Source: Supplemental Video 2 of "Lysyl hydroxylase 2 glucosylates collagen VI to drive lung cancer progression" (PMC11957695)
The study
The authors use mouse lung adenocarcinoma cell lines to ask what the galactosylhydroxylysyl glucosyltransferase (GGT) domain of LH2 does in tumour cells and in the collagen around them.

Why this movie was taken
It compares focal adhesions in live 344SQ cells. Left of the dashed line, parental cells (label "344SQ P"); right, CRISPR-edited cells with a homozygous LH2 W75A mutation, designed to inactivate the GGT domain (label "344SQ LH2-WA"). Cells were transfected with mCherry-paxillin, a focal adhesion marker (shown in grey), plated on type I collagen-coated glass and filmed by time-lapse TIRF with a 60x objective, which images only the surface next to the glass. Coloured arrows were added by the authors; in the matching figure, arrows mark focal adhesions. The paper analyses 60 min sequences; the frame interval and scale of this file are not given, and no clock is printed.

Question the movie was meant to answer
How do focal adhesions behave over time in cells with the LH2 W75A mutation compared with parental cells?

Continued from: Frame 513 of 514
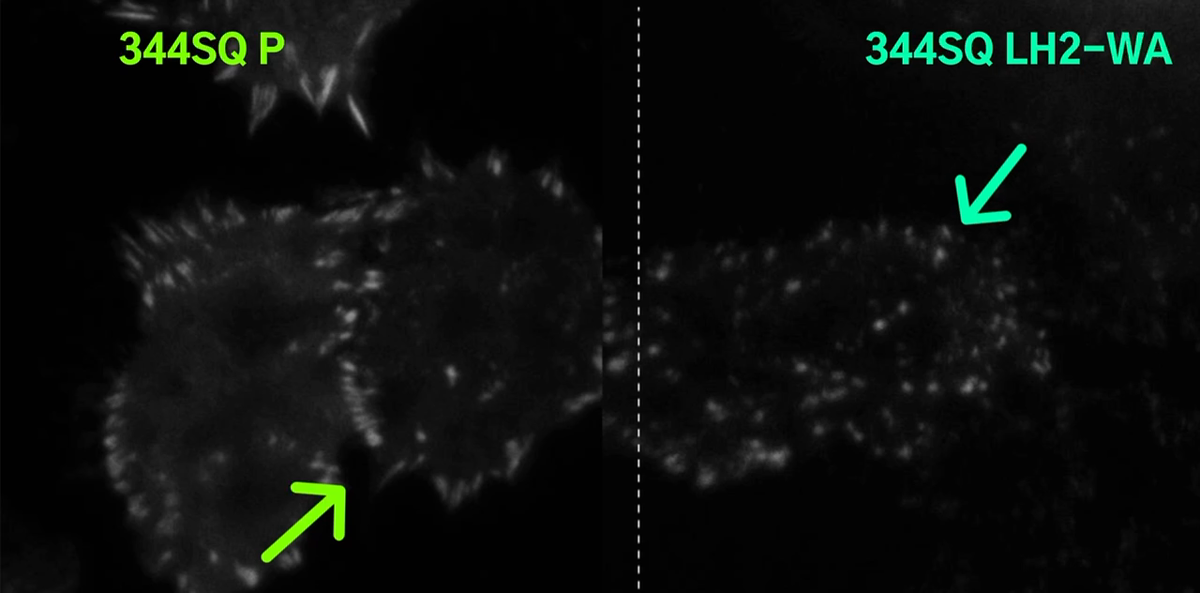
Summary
Integrins grip collagen I, and talin, vinculin and paxillin couple them to actin. Cells move by building, loading and dismantling these sites. No clock is printed; the file holds about 120 distinct exposures, so if it spans the 60 min analysed they are about 30 s apart.

The parental cells kept reworking their margins. By frame 65, a faint spot on the right-hand cell had grown into a large elongated adhesion on a new protrusion; that cell's separate lower process, near the arrow, was withdrawn by frame 225. The left-hand cell drew in its upper-left margin by frames 225–289, filled the bay beside the arrow by about frame 325, then extended a fan of new streaks at its upper-left corner from about frame 430. The upper cell built a tip adhesion by frame 387, which was weakening by frame 511 as another formed on the other side.

In the mutant cells, the compact part of the arrowed cluster and the paired adhesions stayed to the end; the pair became a row of four. The edges still moved: fine spots spread beyond the upper edge by frame 225, a streak formed there and was gone by about frame 398, and the right-flank grip shifted outward. Haze and focus changes, as at frames 301–305 and 417–421, were not turnover.

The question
This movie answers the question partly. Of the adhesions present at the start, about 4–7% of parental ones could be followed to the end, against about 22–32% in the mutant cell, across several detection settings. Large mutant sites therefore tend to outlast parental ones, which fits slower turnover there. However, the median tracked lifetime of all spots was similar in the two panels, the mutant built and released small edge adhesions, and a few parental adhesions lasted throughout. Parental adhesions that slide are also easier to lose. Mature adhesions in another cell line last about 55 min on average [PMC3726642], so survival through such a movie is not abnormal in itself. One main mutant cell, few parental cells, and unstable haze and focus prevent a firm rate comparison. The movie cannot show mechanism, or whether lost glucosylation, rather than another effect of the mutation, is responsible.

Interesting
1. Mutant paxillin ends mostly in short spots, many beneath the cell body, whereas parental adhesions are more radial and marginal (frame 513). Strongly elongated spots were 12–29% of parental and 4–7% of mutant ones at sampled times. Mutant adhesions may bear less organised tension. I am fairly sure of the layout and unsure of the cause. Traction force microscopy with actin and phospho-myosin staining, plus re-expressed wild-type LH2, would test it.

2. A compact adhesion beneath the right-hand parental cell stays nearly in place from the first frames to frame 513, as long as any mutant site, while its cell's margins change. Lifetime may therefore depend on position as well as genotype. I am sure it persists. Tracking adhesions in many cells, with marginal and central sites compared separately, would test it.

3. Where two parental cells meet, adhesions become a ladder of short parallel streaks (frames 413–513). Contact may align their actin, or one edge may be advancing against the other. I am sure of the pattern but not of which cell owns it. Differently labelled paxillin in mixed cells, with E-cadherin blocking, would test this.

